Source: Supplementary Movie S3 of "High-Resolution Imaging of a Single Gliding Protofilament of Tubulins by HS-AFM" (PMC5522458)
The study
The authors use high-speed atomic force microscopy (HS-AFM), which scans a fine tip over a surface, to image in vitro gliding assays at higher resolution than light microscopy. There are no cells: taxol-stabilised microtubules made from purified porcine brain tubulin are placed on surface-bound kinesin (human kinesin residues 1-465, biotinylated).

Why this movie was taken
It shows the assay on the second of two lipid surfaces tested, a DOPC/DOPS/biotin-cap DOPE bilayer on mica, covered with streptavidin crystals that hold the kinesin. The buffer contains 2 mM ATP and paclitaxel. Single panel, no fluorescent label; in this kind of AFM image the orange scale shows surface height, brighter being higher. Long filaments are microtubules; the paper does not identify the small bright spots or the broad light and dark bands. Scan area 2500 × 2500 nm (about 5.5 nm per pixel); observation period 180 s. No clock or scale bar is visible in the frames supplied.

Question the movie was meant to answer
How do microtubules behave over time on this kinesin-coated surface with ATP present?

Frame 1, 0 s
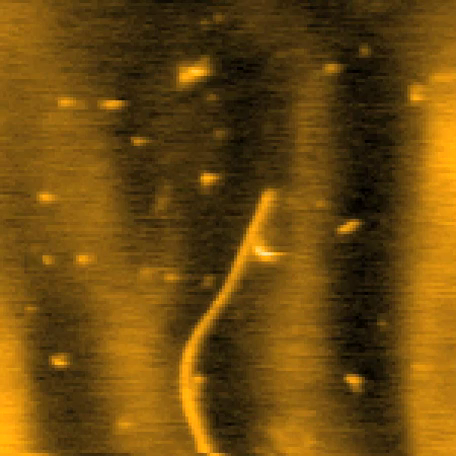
This is a gliding assay stripped to purified parts. A lipid bilayer on mica carries streptavidin crystals, which hold biotinylated kinesin (residues 1–465, the motor heads and part of the stalk). Taxol-stabilised microtubules lie on top. In solution, kinesin uses ATP hydrolysis to step toward a microtubule's plus end; when the motors are fixed, the same stroke pushes the filament along with its minus end leading. Because paclitaxel suppresses growth and shrinkage, steady displacement of an end should mainly report transport. The movie tests whether 2 mM ATP drives gliding here, and how smoothly.

One microtubule is on the surface now, with about 1.5 µm in view: one end lies free mid-field, while the other continues beyond the scanned area. It bends through roughly 45° within about half a micrometre, then runs nearly straight to the tip. Microtubules are stiff, with millimetre-scale persistence lengths in other work, so thermal motion alone is unlikely to make this bend; kinesins probably hold or push it at several points. A raised particle touches its flank behind the tip. It and the scattered spots could be protein clusters, tubulin fragments or debris; height alone cannot identify them. One frame shows neither polarity nor movement, so whether the free end leads or trails remains open.

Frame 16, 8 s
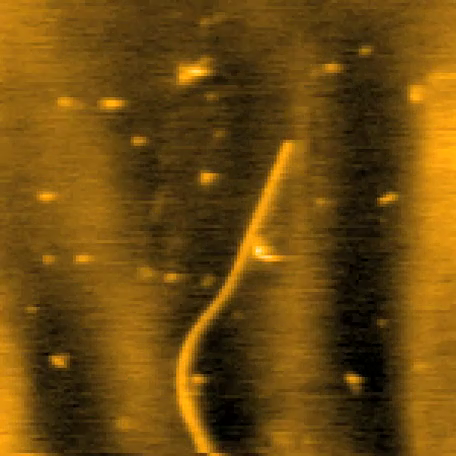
Kinesin is now gliding the microtubule across the streptavidin surface. Its free end advances about 280 nm, roughly 35 nm/s, so this is the leading end and, because kinesin-1 walks toward the plus end, presumably the minus end. Paclitaxel makes growth an unlikely explanation. The shaft keeps feeding through nearly the same bend, as expected if attached motors hold it to its track. The bend bows outward slightly, perhaps because motors behind push a little harder than those ahead allow. This is slow compared with the several hundred nm/s typical of kinesin-1 at saturating ATP; temperature, inactive motors or the scanning tip could each contribute.

An elongated particle about 130 nm long travels a similar distance roughly along its own axis. It stands about as high above the surface as the long filament does, so it is probably a short gliding microtubule fragment. The other spots, including the one touching the shaft, stay put: they are surface-bound, not cargo. Neither mover stops for long; both keep advancing from scan to scan.

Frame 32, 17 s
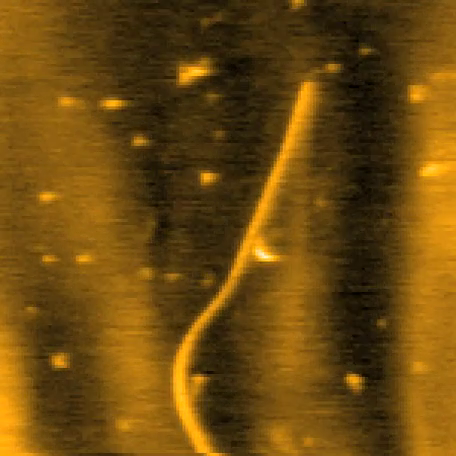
Kinesin keeps pushing the long microtubule in the same direction: its leading end advances about 350 nm, close to 40 nm/s, without pausing or reversing. The leading segment turns by only a few degrees, probably because each newly exposed length of tip is captured by whichever motors lie nearest ahead. Behind it, the bend persists and bows outward by perhaps another 15 nm, consistent with slightly uneven pushing along the shaft, though small enough to be tentative. The particle on the flank stays put as the shaft slides past, so it offers no visible block.

The short presumed fragment travels about 290 nm and crosses from a low band onto a higher one without being stopped there. That height difference is therefore no barrier; whether it is real relief or scan background is unclear. The long filament advances evenly, while the fragment makes a large jump at about 14–16 s and then barely moves for a scan. Fewer motors probably engage the fragment, making its motion more irregular.

At 17 s the end of another filament just shows at the edge of the scan, ahead of and beside the first one's leading end.

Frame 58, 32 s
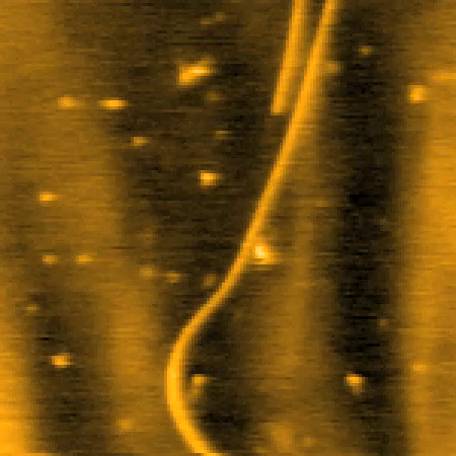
Kinesin now drives two long microtubules past each other in opposite directions. A second one enters head-first, its end covering about 600 nm (roughly 40 nm/s), while the first advances at about 33 nm/s until its tip leaves the scan. Kinesin reads each filament's own polarity, so the two presumably lie antiparallel, each led by its minus end. Opposite motion at similar speeds also rules out buffer flow or tip drag in one direction as the main driver.

The newcomer's tip veers gradually toward its neighbour, coming within about 100 nm without touching; neither stalls, so each is still propelled by its own motors. The first slows from nearly 40 to about 30 nm/s after 20 s while the second holds 40 nm/s or a little more, so the change belongs to that filament rather than to the assay as a whole. The short presumed fragment glides out of view.

The first microtubule's bend bows outward by another 40 nm or so, away from a stationary particle. Three intervals of the same trend make compression from behind, with weak lateral anchoring at the bend, more likely.

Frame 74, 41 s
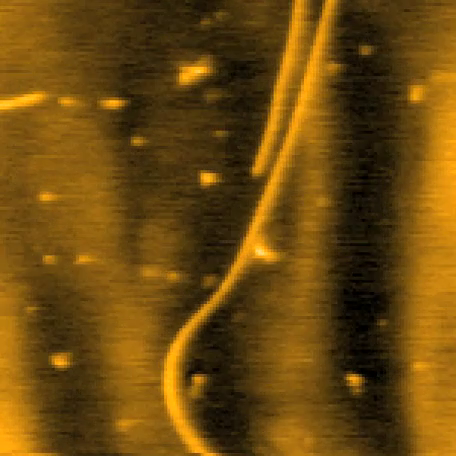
Kinesin keeps driving the second microtubule alongside the first: its leading end covers about 365 nm, again near 40 nm/s, with no stall. The gap at its tip narrows only slightly, to roughly 90 nm, and the two run almost parallel. Motors are probably guiding the newcomer along its own path, with no sign of the filaments binding each other.

A third filament now enters from the opposite flank, at about 38 s, on a course that lies about 60° from the other two. Its visible tip lengthens from about 90 to 250 nm over some 2 s, around 70 nm/s and so faster than the second microtubule. Such a short stretch leaves open whether the difference lasts, but three headings fit motors that can push filaments in many directions.

With its ends outside the scan, the first microtubule has no mark by which to measure gliding. Its bend still creeps outward by about 10 nm, which hints at continuing compression but does not prove transport.

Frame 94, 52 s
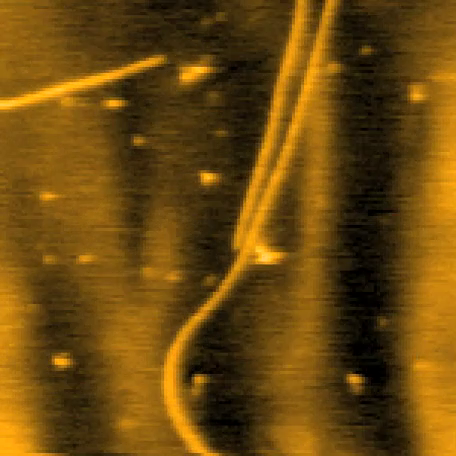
Kinesin pushes the second microtubule's leading end another 415 nm or so, still near 40 nm/s, until its outline merges with the first filament's close to the stationary flank particle. AFM tip broadening hides whether they truly touch, but the newcomer neither slows clearly nor crosses. Its motors evidently still outpull any resistance from the neighbour.

The third microtubule advances almost 690 nm, about 60 nm/s, so its higher speed is now well supported. Its scan-to-scan fluctuations do not follow the second's, as expected if each filament is driven by its own set of motors. The lasting difference between them probably reflects how many active motors, or how much drag, each filament meets. Its tip curves gently past small particles that stay fixed and nears a larger one.

The first microtubule's bend creeps outward by only about 10 nm. Slow creep still fits compression from behind, weakly resisted at the bend, although sliding along an almost fixed path would look much the same.

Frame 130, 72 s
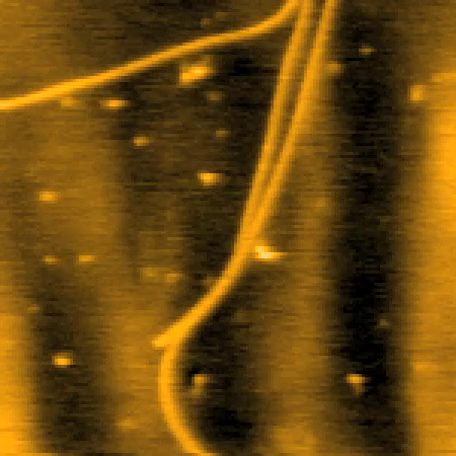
Kinesin now drives microtubules into each other, and the two encounters end differently. The second microtubule runs flush against the first for several hundred nanometres, still at about 35 nm/s. Where the first bends sharply, the newcomer's tip goes straight on and by 72 s projects past its outer side. A filament bonded to its neighbour should have followed the bend, so this contact was probably just side-by-side crowding, with the newcomer's own stiffness and motors setting its course.

The third microtubule passes the large particle undisturbed at 50–60 nm/s and meets the second's flank at about 65–69 s. Its front then turns sharply and leaves the scan alongside that neighbour, while its shaft keeps a smooth curve. The second's shaft is not visibly pushed aside. Probably the other filament acts as a steric wall while motors behind keep pushing; whether the tip later crosses is out of view.

The first microtubule's bend shifts outward again by perhaps 25 nm, so its outward creep has continued throughout, at an uneven rate.

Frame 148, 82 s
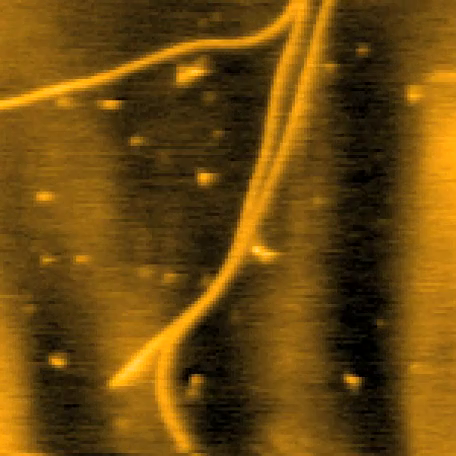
Kinesin carries the second microtubule clear of its neighbour: about 410 nm now projects straight past the first filament's bend, and the tip has gained roughly 315 nm, about 32 nm/s after allowing for a small shared drift. It neither turns back nor follows the bend, which strengthens the reading of crowding rather than bonding.

The third microtubule is now deforming. Just behind its turn against the neighbours, the shaft bows by about 50 nm to the outer side of that turn and its gentle arc becomes an S-shape. Motors behind are probably feeding the shaft in faster than the front can slide away, so it buckles where few motors hold it sideways; its out-of-view tip may be slowed.

The first microtubule's trailing end reaches the scan at 82 s, so this filament was still gliding while both its ends were out of view. Its incoming shaft keeps its place to within about 10 nm, so the slow outward creep has paused; with the tail now entering, fewer motors may be pushing on the bend from behind.

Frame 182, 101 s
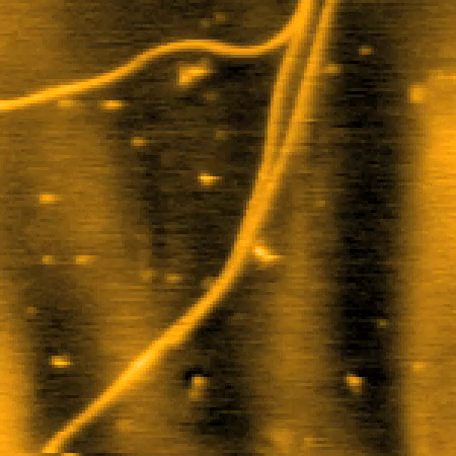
Kinesin now draws the first microtubule's trailing end through view. From about 82 s its tail retreats some 500 nm at roughly 32 nm/s, almost matching its leading end about a minute earlier, so it probably kept moving throughout. As the tail shortens, the hooked shaft straightens and swings in until its end lies against the second microtubule. With fewer motors holding the rear, its own stiffness probably relaxes the bend.

The second microtubule's tip keeps its straight course at about 32 nm/s and reaches the scan edge near 98 s. It is not carried backward by the departing neighbour, further evidence against strong bonding.

The third microtubule's S-shape deepens by about 40–50 nm, consistent with continued compression. That stores little extra length, so either its front still slides or its feed has slowed; with no visible end, I cannot tell which.

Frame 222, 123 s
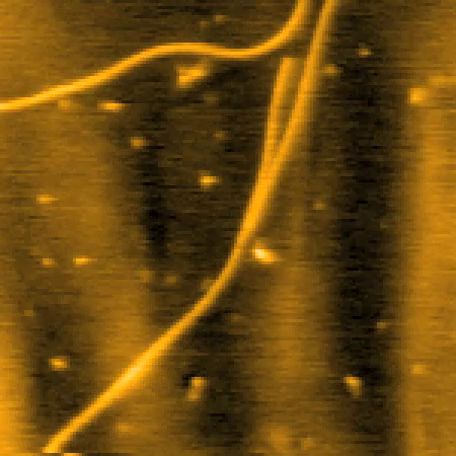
Kinesin has now carried the second microtubule far enough that its trailing end appears, clear of the third filament's turn by 123 s. The end was hidden in that contact until about 120 s, which is too brief for a firm speed. However, its front entered about 105 s ago, and at 32–40 nm/s, allowing for the distance the tail has already come in, that implies a filament of roughly 3.5 µm.

The first microtubule keeps gliding the opposite way. Its tail, marked by the step where the pair thins to one filament, retreats some 730 nm, about 33 nm/s, past the fixed flank particle. The second's shaft barely shifts as this antiparallel neighbour slides along it, more evidence for contact without strong bonding.

The third microtubule's crest moves back along the shaft by about 80–100 nm, and the incoming part bows sideways by perhaps 30 nm, so compression probably still reaches backward. Its turn has not relaxed although the second filament no longer blocks that spot; attached motors may be holding the curve, but it has been free for too short a time to tell.

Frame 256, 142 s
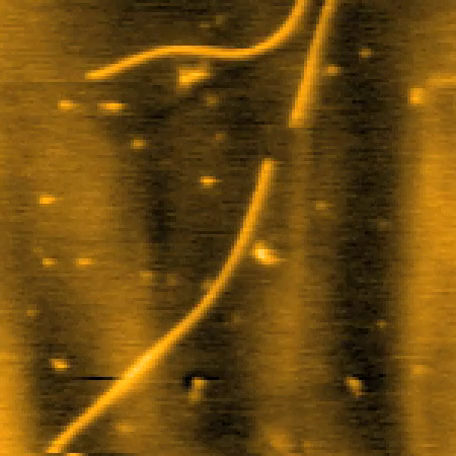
Kinesin has now carried the two antiparallel microtubules completely past each other. Their trailing ends slide by at about 137–139 s and lie roughly 250 nm apart by 142 s. The second microtubule's tail moves about 570 nm and the first's about 610 nm the opposite way, both near 30–32 nm/s. Neither filament jumps, recoils or is dragged along on parting, which argues against strong adhesion between them. The second is slower here than when it entered alone at about 40 nm/s, so weak friction is not excluded, but the third, which has no antiparallel partner in view, is also slower than at its entry. The second's tail retraces its established curve, as expected if bound motors guide the shaft.

The third microtubule's trailing end enters at about 132–133 s and follows at 50–55 nm/s, so it has kept gliding faster than the others. Its S-shape hardly changes as shaft feeds through, so its front must be leaving at nearly the same rate. Of the two explanations left open at 101 s, a slowed feed is therefore unlikely, and continued compression now looks less likely too; motors probably hold the curve as a track, with the original buckle set by the earlier collision.

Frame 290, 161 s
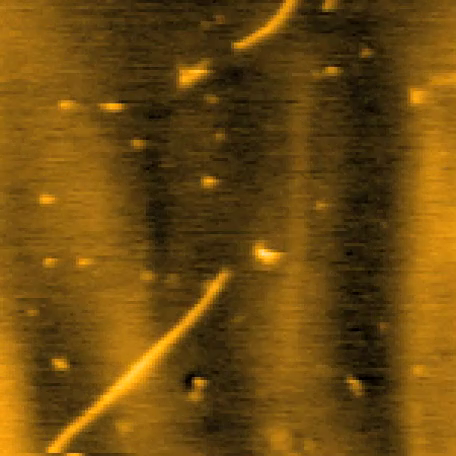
Kinesin is now carrying all three microtubules out of the scan tail-last, and none pauses, reverses or detaches. The tails of the first and second move roughly 650 nm in opposite directions, averaging about 34 nm/s each. Neither changes abruptly after parting; the first holds about 35 nm/s, while the second quickens gradually from about 31 to 38 nm/s. That slow rise could be a little friction lost or simply a changing set of motors; one filament cannot decide. The third is still fastest at about 45 nm/s, though its lead has narrowed.

The first and second filaments' tails stay almost exactly on the paths their shafts occupied, so motors probably guide each filament right to its end. The third's tail follows most of its S-curve, then rises about 30 nm away from its old dip near the large particle. That is probably elastic straightening once few motors remain behind to hold it. The flank particle stays fixed as the second's tail passes, confirming that it is bound to the surface.

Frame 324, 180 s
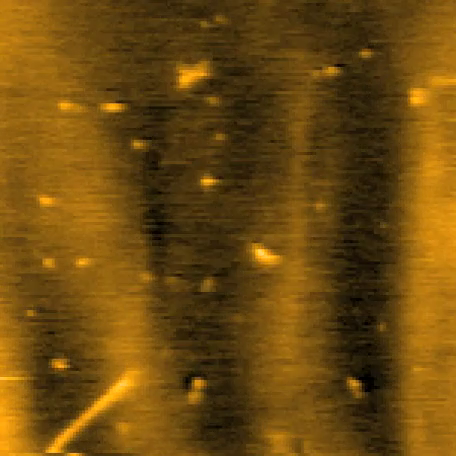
Kinesin finishes clearing the field, and only the second microtubule is still in view, leaving tail-first. The first filament's tail is gone by 164 s and the third's by 171 s. The second's tail covers about 750 nm, close to 40 nm/s, the same as its leading end managed early on, so this filament shows no lasting loss of drive over about 160 s. It briefly quickens to about 55 nm/s over several scans at 172–176 s, then eases back; the number of motors pulling may have changed, but no other filament is left for comparison.

The tail stays on the shaft's established path to the end, with no swinging free, so motors probably hold it along its whole length. As it passes, it clears a small fixed particle beside its path that was already on the surface at the start, so the filament did not deposit it. Overall, ATP supports continuous one-way gliding for each filament on this surface, with bending and crowding but no visible reversals or lasting stalls.

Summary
Surface-held kinesins step along microtubules using ATP; because the motors are fixed, each filament is pushed lengthwise, presumably minus end first. Paclitaxel makes growth or shrinkage an unlikely cause of the displacements. The first microtubule glided at 30–40 nm/s until its tip left view at about 30 s, while a bend in its shaft crept outward until about 70 s. A second, appearing at 17 s, ran the opposite way, at about 40 nm/s at first and 30–37 nm/s later. It came alongside the first at about 52 s and continued straight past the bend by 72 s. A third, entering at 38 s, moved at about 45–65 nm/s, met the second at 65–69 s, turned sharply and had taken an S-shape by 82 s. Trailing ends followed: the first's from 82 s, with its bend straightening, the second's from about 120 s and the third's from about 132 s. The antiparallel pair separated at 137–139 s. By 180 s only the second's tail remained.

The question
With ATP present, each long microtubule glides continuously in one direction, largely along its own length, with no visible reversal, detachment or lasting stall. Leading ends show this at 0–30 s (first), 17–97 s (second) and 38–65 s (third); trailing ends show it at 82–161 s (first), 120–180 s (second) and 132–169 s (third). Filaments travel independently, bend where they are loosely held, and can deflect when they meet (65–82 s).

The movie answers how they move clearly, but why only partly. Individual kinesins are not resolved, there is no ATP-free comparison, polarity is inferred, and only three long filaments are seen. One image about every 1.1 s shows no pauses of several seconds in the long filaments, but shorter ones would be missed.

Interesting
First, the antiparallel pair slides in close contact without recoil or sideways dragging (52–142 s). This suggests crowding without strong bonding. Weak friction remains possible: the second filament ran at about 40 nm/s before contact, about 30 nm/s late in it, and 38–40 nm/s from about 157 s. The first also varied by as much before contact, so this is only a hint. Tip broadening hides the true gap. Varying filament density and salt while measuring speed before, during and after contact would test it.

Second, the third filament keeps its S-curve after the second's tail clears the turn (123–142 s). Bound motors may preserve a collision-made path that later shaft follows. Confidence is moderate, because an obstacle beyond view could also hold it. Changing kinesin density and using a wider scan would help.

Third, speeds differ between filaments, and all are slow for kinesin-1 at saturating ATP; gliding on casein-passivated glass can reach about 950 nm/s (PMC3108588). That the third is fastest is secure, the cause unknown: active motor number, drag or tip force. Scan-to-scan fluctuations are not shared between filaments, so they probably arise at each filament or from measurement noise. Varying scan force, temperature and motor density, with fluorescence controls, could separate these.

